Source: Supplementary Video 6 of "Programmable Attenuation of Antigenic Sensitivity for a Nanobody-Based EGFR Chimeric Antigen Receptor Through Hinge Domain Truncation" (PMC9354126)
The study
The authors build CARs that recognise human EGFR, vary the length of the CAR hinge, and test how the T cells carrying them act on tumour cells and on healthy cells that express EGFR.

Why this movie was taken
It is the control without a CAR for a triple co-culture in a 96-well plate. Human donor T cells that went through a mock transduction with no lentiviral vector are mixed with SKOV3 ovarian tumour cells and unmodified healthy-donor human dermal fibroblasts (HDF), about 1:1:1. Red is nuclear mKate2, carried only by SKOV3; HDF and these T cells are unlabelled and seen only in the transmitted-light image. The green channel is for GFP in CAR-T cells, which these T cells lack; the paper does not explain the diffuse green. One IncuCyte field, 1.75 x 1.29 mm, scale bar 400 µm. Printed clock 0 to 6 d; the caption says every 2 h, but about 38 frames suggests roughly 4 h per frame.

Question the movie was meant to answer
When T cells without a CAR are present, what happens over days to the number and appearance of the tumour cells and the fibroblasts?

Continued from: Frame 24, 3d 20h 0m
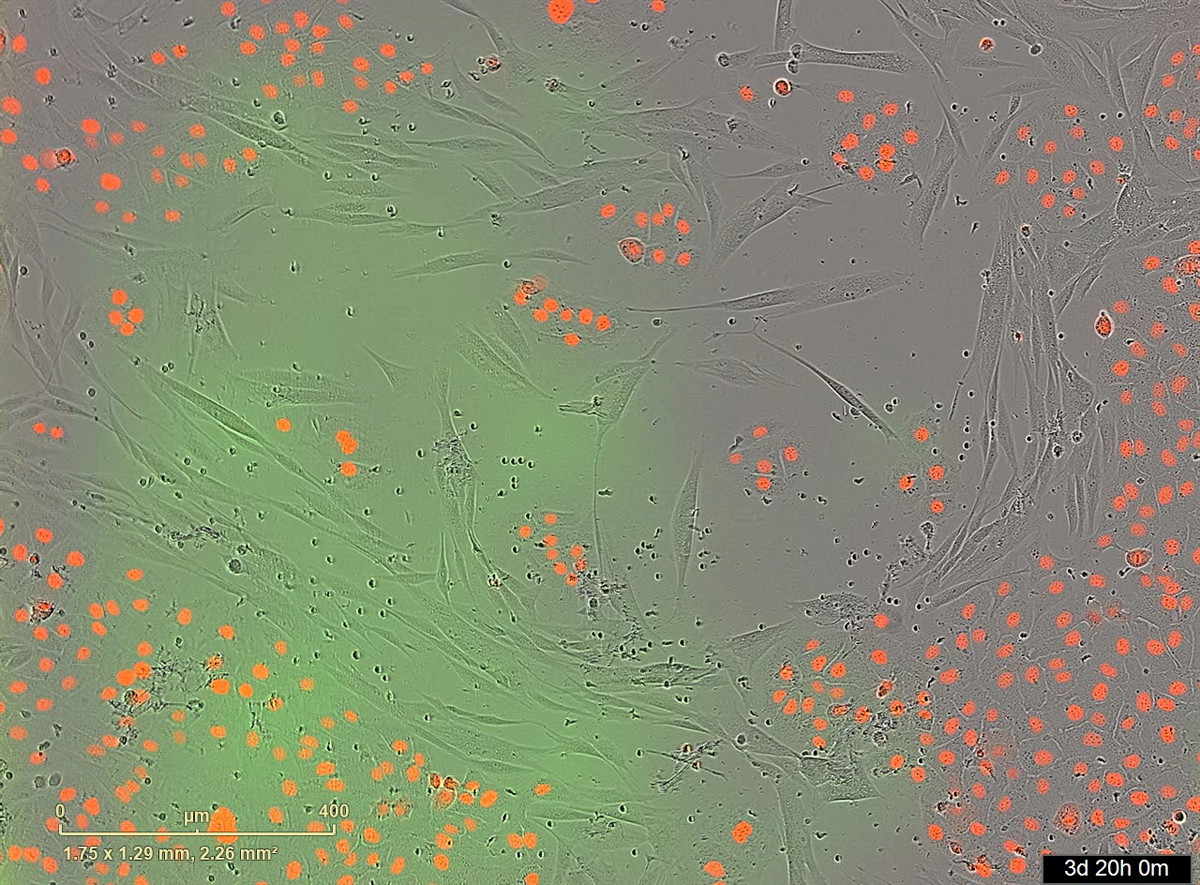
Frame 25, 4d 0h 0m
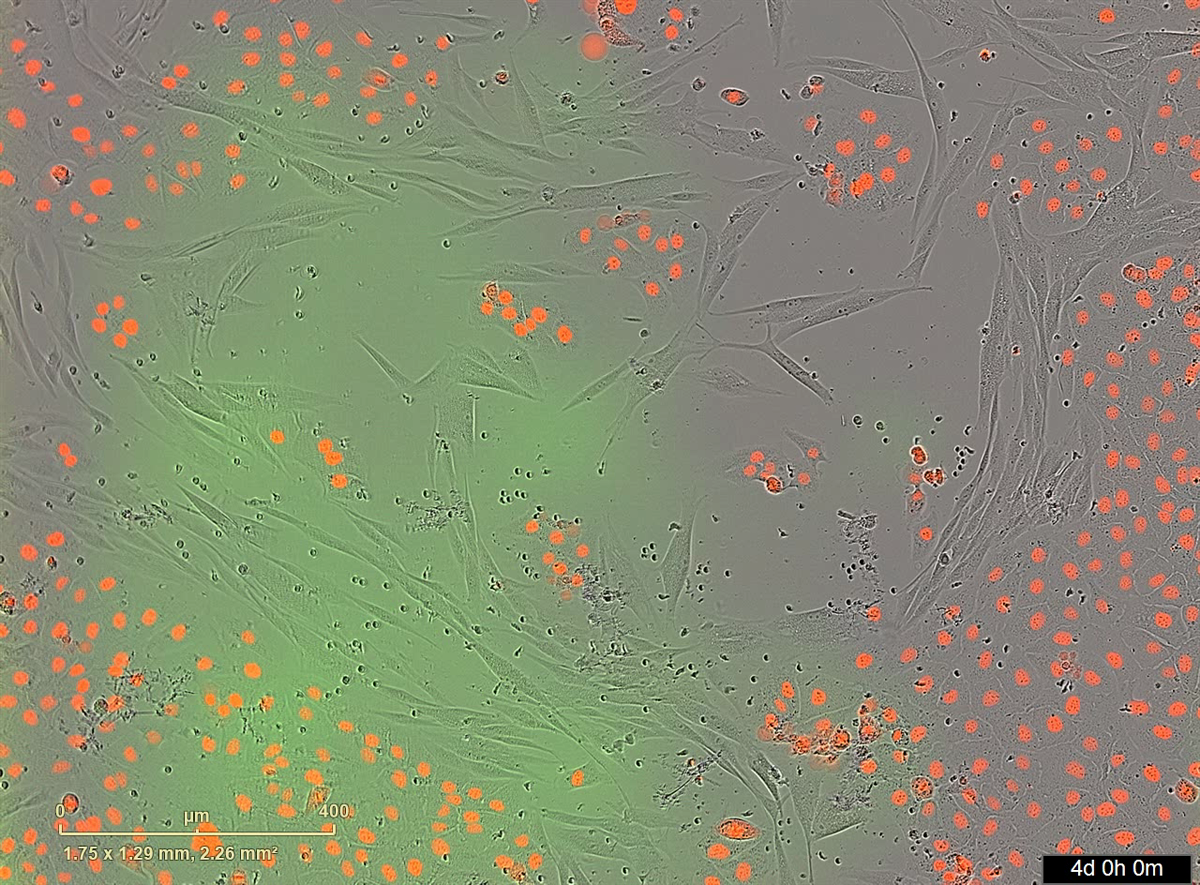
SKOV3 cells are still cycling and advancing unopposed. Right of centre, two cells of a four-cell clone have rounded up together, one already a doublet in probable late mitosis, as expected of sister cells with similar cycle timing. The earlier metaphase cell has left its place in the right-hand sheet and close nuclear pairs lie nearby, so it has probably divided. The small left clone gains a fifth nucleus. Higher up, the sheet's front has moved several tens of micrometres toward the fibroblast stream, which stays spread and aligned.

Growth coexists with local loss. In the lower clone that merged with the sheet, tumour cells have drawn into a tight heap with granular bodies and hazy mKate2, probably piling up while some die. Within the sheet, a rosette of small mKate2-positive bodies suggests nuclear fragmentation, or a multinucleated cell after faulty mitosis. No T-cell swarm marks either site, which favours crowding or mitotic failure over immune attack, though single contacts cannot be excluded.

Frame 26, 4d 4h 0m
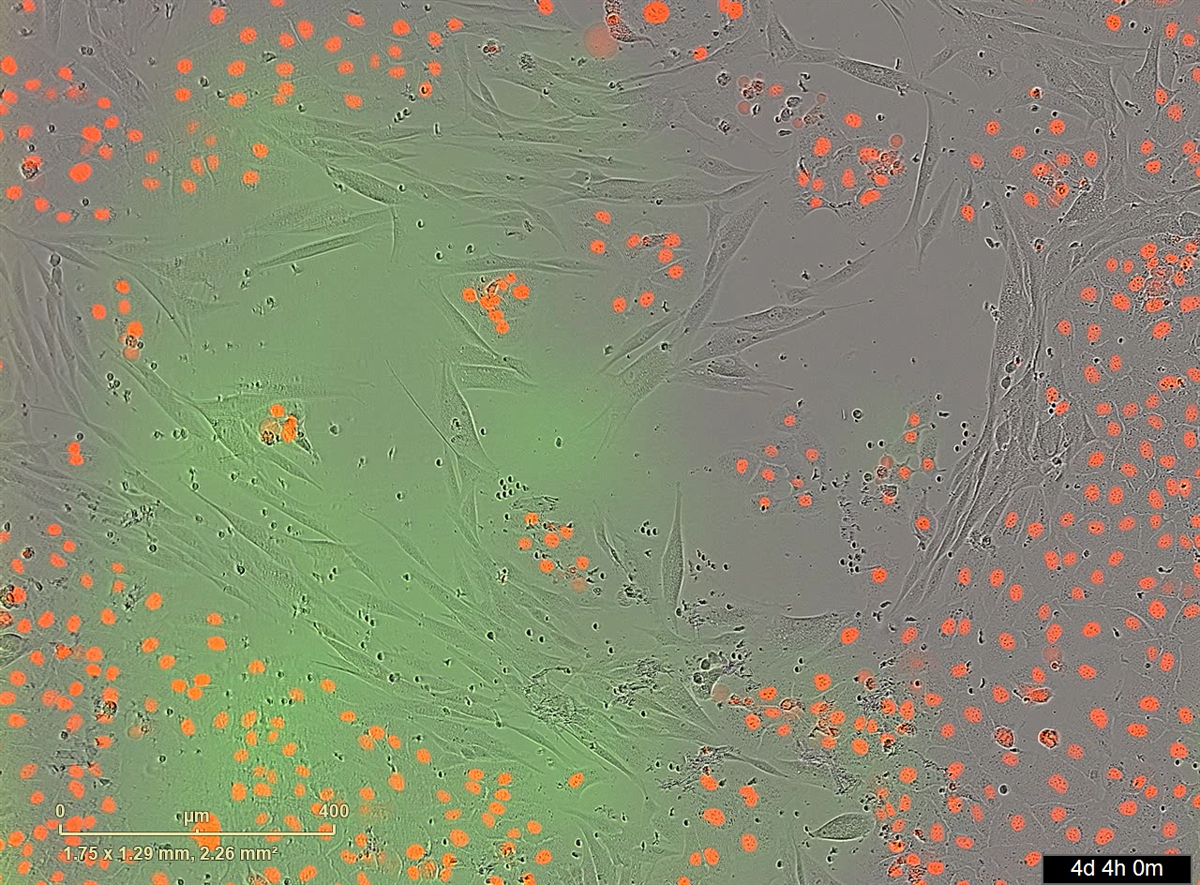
SKOV3 cells are completing divisions and respreading, while others begin to die clone by clone. The late-mitosis reading for the clone right of centre holds: its two rounded cells have given way to several flattened cells with intact nuclei, although hazy, granular bodies remain among them. In the neighbouring clone, the rounded cell has also been replaced by spread cells, and about eight nuclei now sit farther apart. Two cells in the large sheet have newly rounded up, either entering mitosis or dying.

On the left, two small clones are failing. The five-nucleus one now has a granular cell with a hazy mKate2 body, and the left-central one has drawn into a tight clump with another. Near the upper-right clone, a compact tumour cell has broken into small mKate2-positive bodies; unlabelled round bodies lie among them, so T-cell contact is possible, but no swarm is visible. The rosette in the sheet has become a blurred remnant beside a dark granule, favouring apoptosis over multinucleation. The lower heap, by contrast, has loosened into many flattened nuclei, so much of that piling was reversible.

Fibroblasts remain elongated, their stream still intact and densely packed against the tumour sheet.

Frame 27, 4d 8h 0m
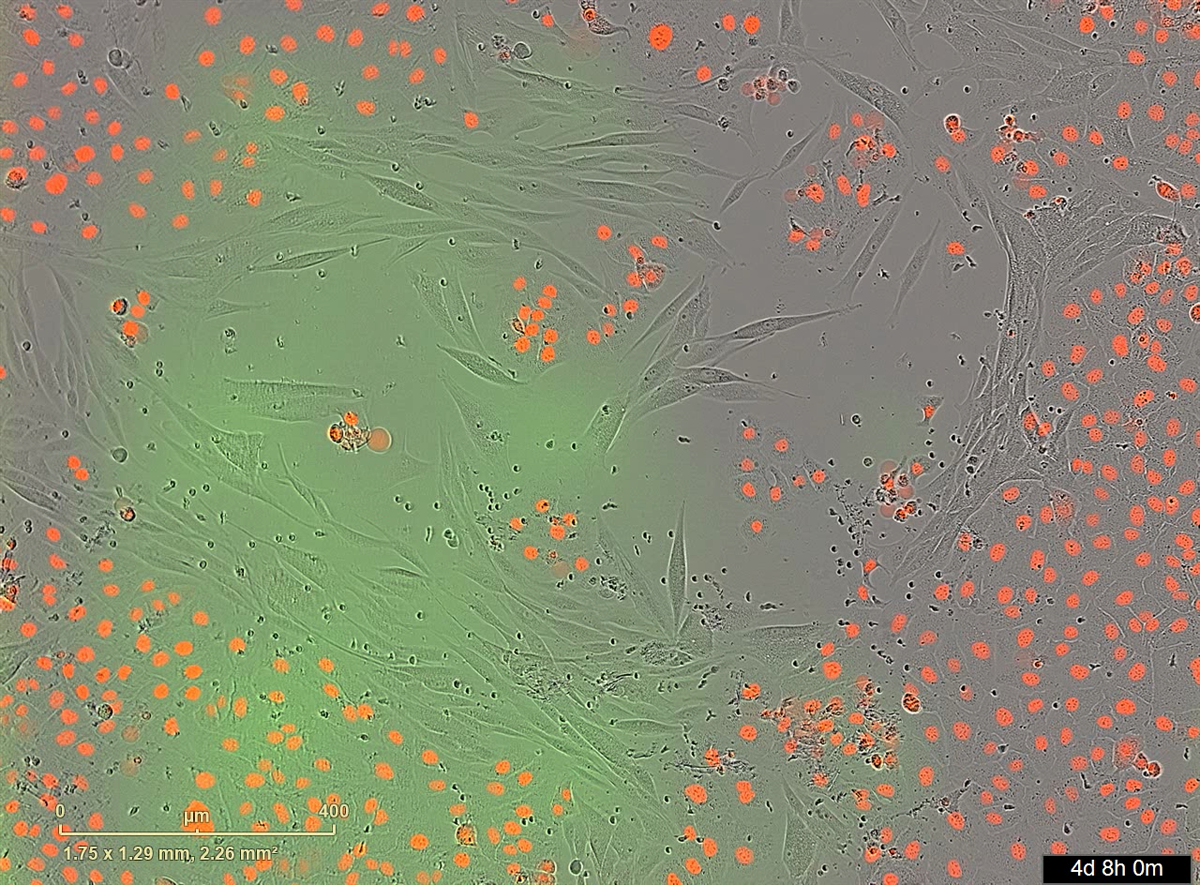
Loss is now concentrated in small, isolated SKOV3 clones, while the large sheets stay mostly healthy. Right of centre, the clone that had respread by 4d 4h collapses: most cells round into a granular cluster with hazy, probably loosened mKate2-positive bodies, and its few attached members are shrunken. The left-central clone, already clumped at 4d 4h, is now mostly rounded with a larger hazy body, and the small left clone that had just gained its fifth nucleus has rounded, granular cells at both ends. Three clones failing within hours of one another suggests death or failing adhesion shared by neighbours. T cells probably lie among nearby small bodies; without swarming, weak allogeneic killing cannot be separated from stress or mitotic failure. Even so, "unopposed" growth now seems too strong.

In the right-hand sheet, the two newly rounded cells are gone from their places among flattened nuclei, so division is likely for at least one. New rounded cells, including a close pair, suggest continued cycling. The lower heap contracts again around debris, so its loosening was temporary.

Fibroblasts remain spread, and their stream still borders the sheet, showing no comparable loss.

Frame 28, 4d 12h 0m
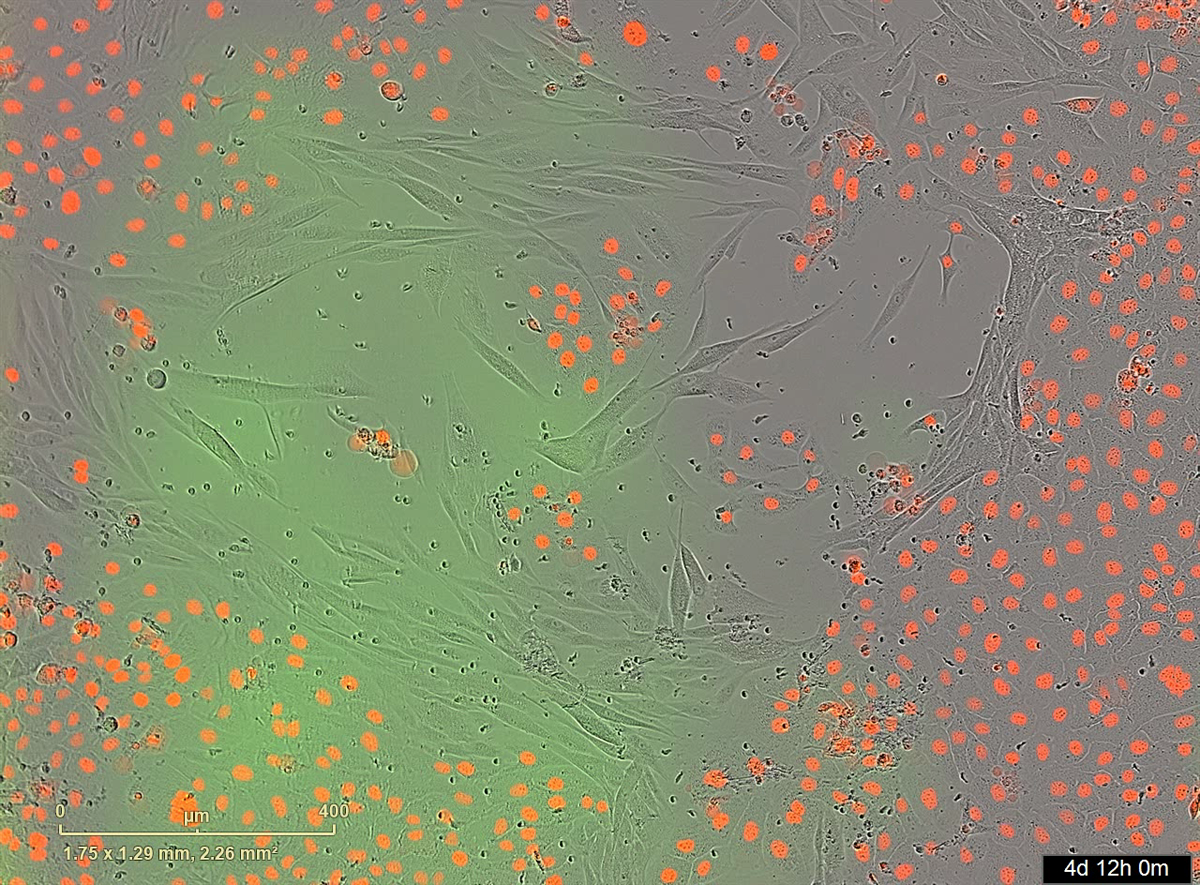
Death of the collapsed SKOV3 clones is now looking permanent, but small clones do not all share that fate. Right of centre, the granular cluster stays rounded as its mKate2 signal fades, consistent with membrane failure; the left-central one also fails to respread. Yet the nearby seven-nucleus clone has opened into a ring of about eight flattened cells, and two central clones spread until they meet. The earlier link between loss and isolation was therefore too general.

The right-hand sheet keeps moving inward, probably carrying in the giant cell with a lobed nucleus at its outer edge. That nucleus suggests polyploidy after failed mitosis. Some rounded cells persist or become hazy remnants, so not all were dividing.

Fibroblasts extend their stream onto the dead cluster and bound the upper gap with a smooth arc, probably under contractile tension. They also appear to gather debris into tighter clumps. T cells remain dispersed, without swarming.

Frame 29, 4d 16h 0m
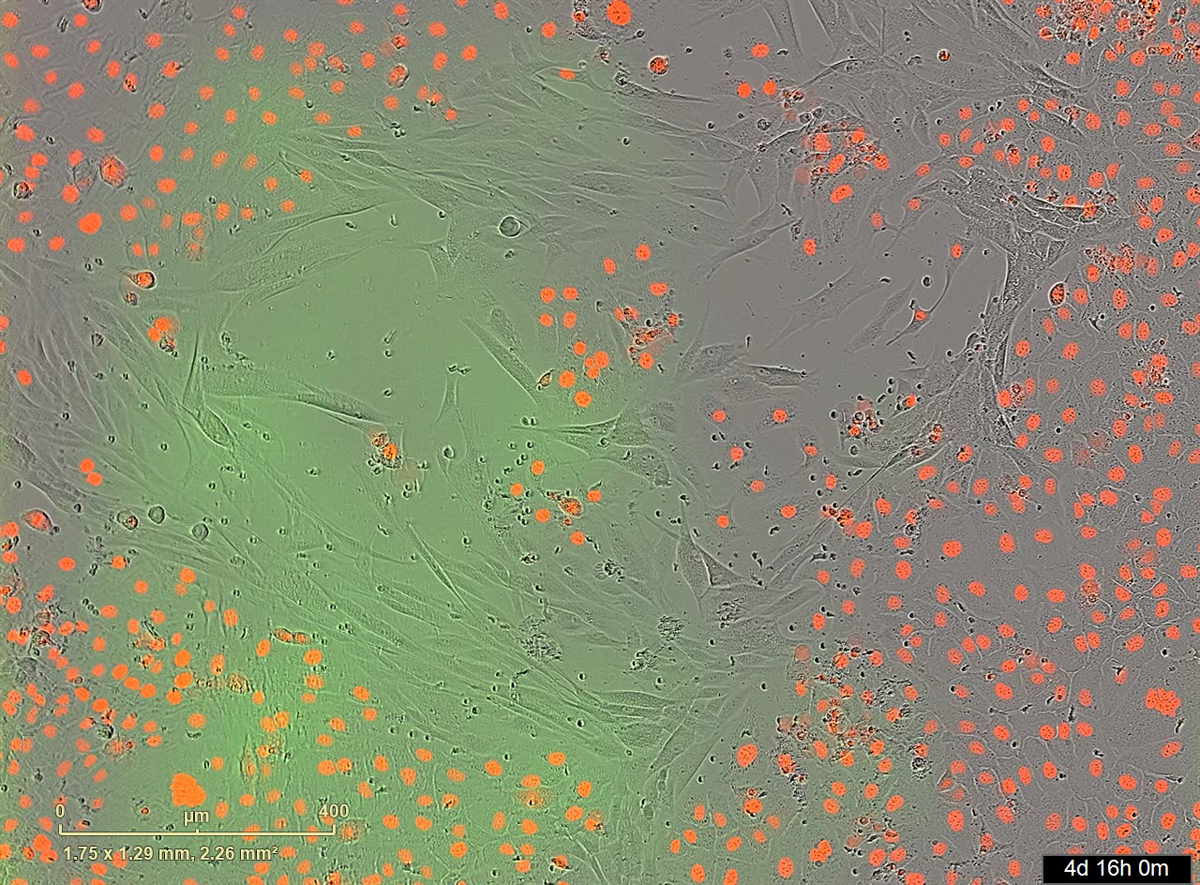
SKOV3 gain and loss are now running side by side, with death spreading beyond the small clones. In the lower heap, the compact mass has broken into granular bodies with hazy mKate2, so this loosening, unlike the earlier one, looks mostly like death and detachment. Granular foci also enlarge at the upper-right corner, inside the right-hand sheet and in the upper-right clone, and the middle of the lower-central clone turns granular. Crowding, mitotic errors or weak alloreactivity are all possible causes; T cells still form no swarm.

Most of the sheet nevertheless stays intact and advances. Close nuclear pairs within it are probably recent daughters, while the ring-shaped clone loosens further as the front nears it, so the two populations are joining.

Fibroblasts stay viable and remodel: the lower part of their strand splays out and sends a long process along the tumour front, and the dead cluster beside it shifts by nearly 100 µm, probably towed. A large, round unlabelled cell newly present among the upper fibroblasts may be one in mitosis.

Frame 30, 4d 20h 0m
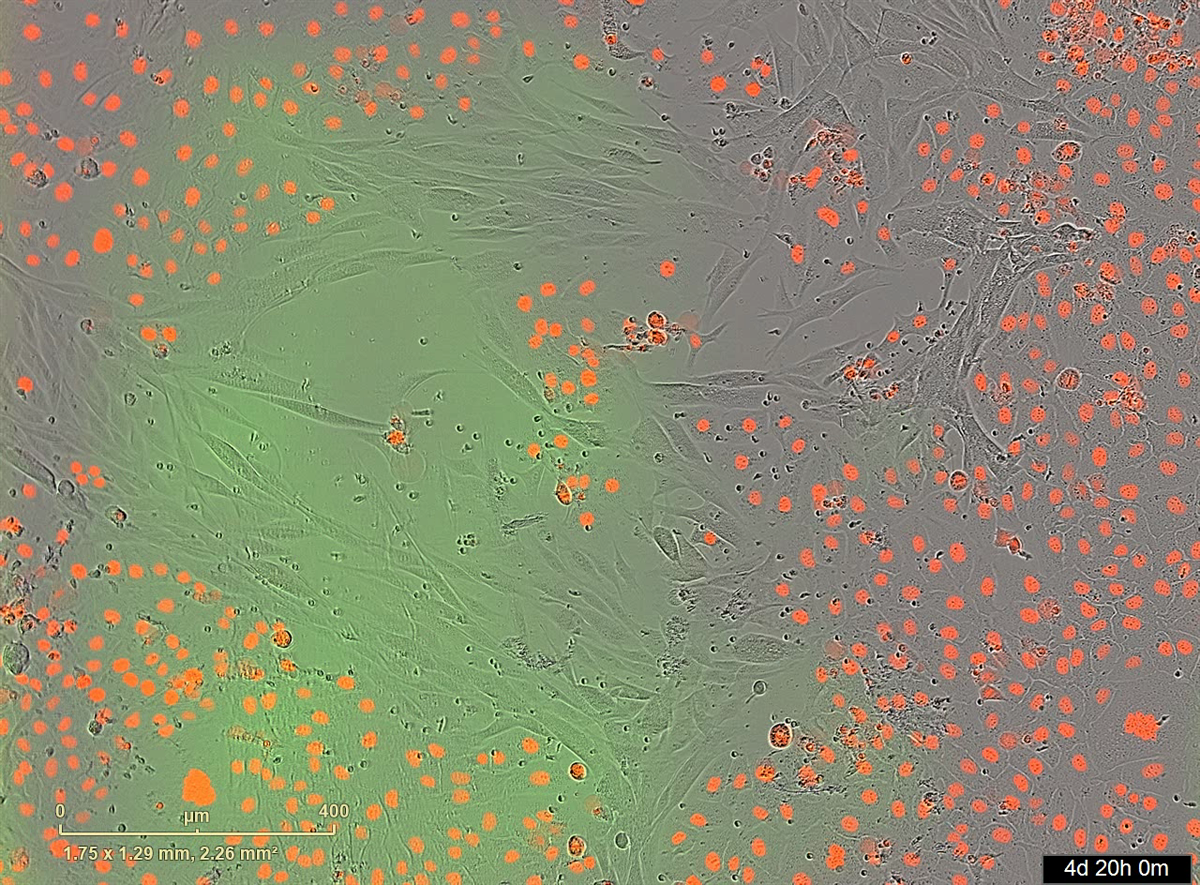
SKOV3 cells show a fresh wave of cell division even as death continues. Several have newly rounded in or near the right-hand sheet, some with a central chromosome bar that fits metaphase. At its lower-left edge a very large rounded cell with clumped contents lies near where a big nucleus was, perhaps an enlarged, polyploid cell entering mitosis. The giant lobed nucleus stays undivided. On the left, a close pair becomes four nuclei, another near-synchronous sister division.

The lower heap still holds many flattened nuclei among the debris, so the earlier note overstated its death. Granular foci persist or grow at the upper-right corner and in the upper-right clone, and one sheet cell has retracted into an angular, probably dying remnant. T cells still form no swarm.

The ring-shaped clone now merges with the sheet. Fibroblasts keep remodelling their strand and remain spread; the rounded unlabelled cell among them is gone from its place, compatible with mitosis, though it may have drifted.

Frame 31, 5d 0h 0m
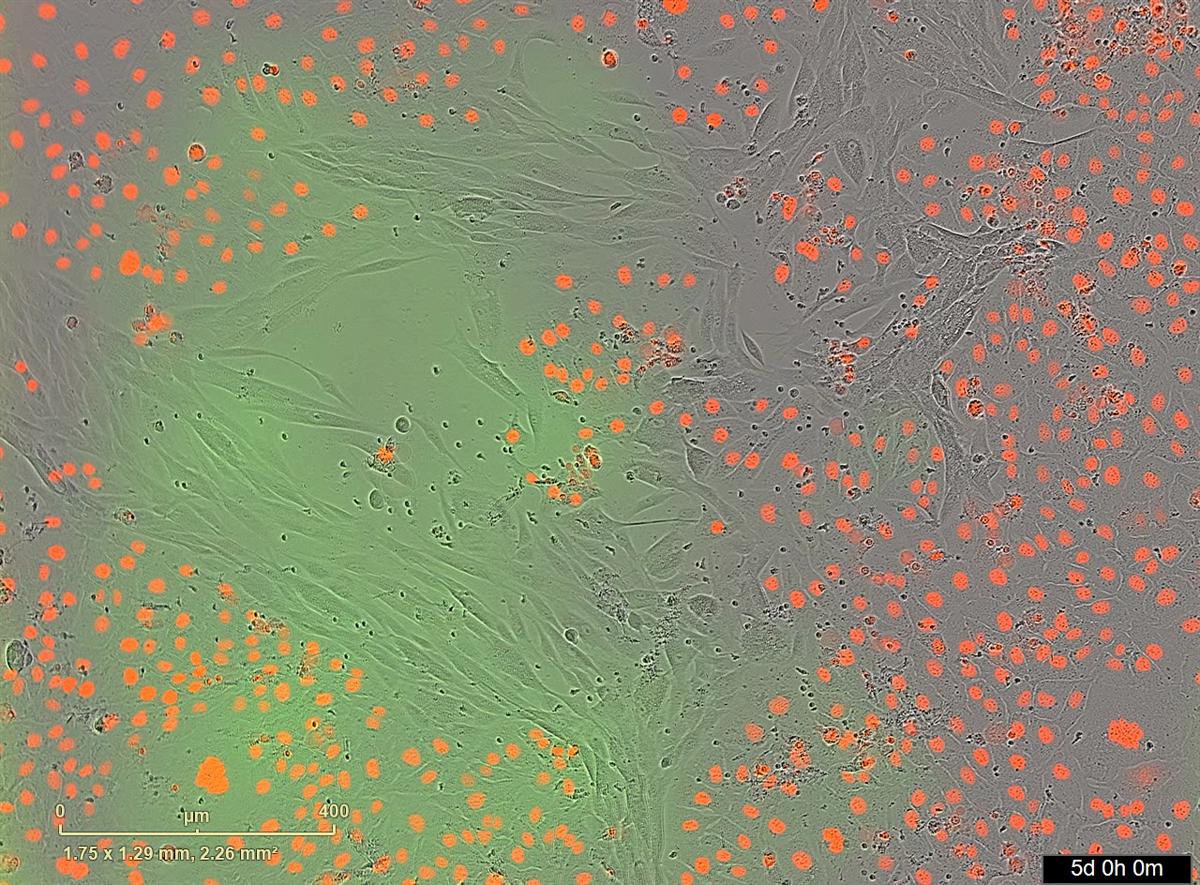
The mitotic wave in SKOV3 is resolving into daughters. The very large rounded cell at the sheet's lower-left edge has respread, leaving two big nuclei nearby, so it probably divided despite its size. The bar-bearing cell higher in the sheet has also gone from its place, with small, close nuclei nearby. Much of the lower-left colony flattens again, while its giant nucleus and the lobed one remain undivided.

Death continues among neighbours. Along the sheet's upper part, tumour cells leave hazy mKate2 and small ringed bodies, either apoptotic fragments or T cells on top. Near the lobed giant, a sharp nucleus has become a diffuse mKate2 patch, suggesting failure of nuclear containment, or early mitosis. The last attached cells of the small left-hand clone that began failing at 4d 4h draw into a granular clump, completing its collapse over about 20 h. T cells still form no swarm.

Fibroblasts keep bridging the colonies, and their strand extends down within the tumour sheet, with SKOV3 now on both sides.

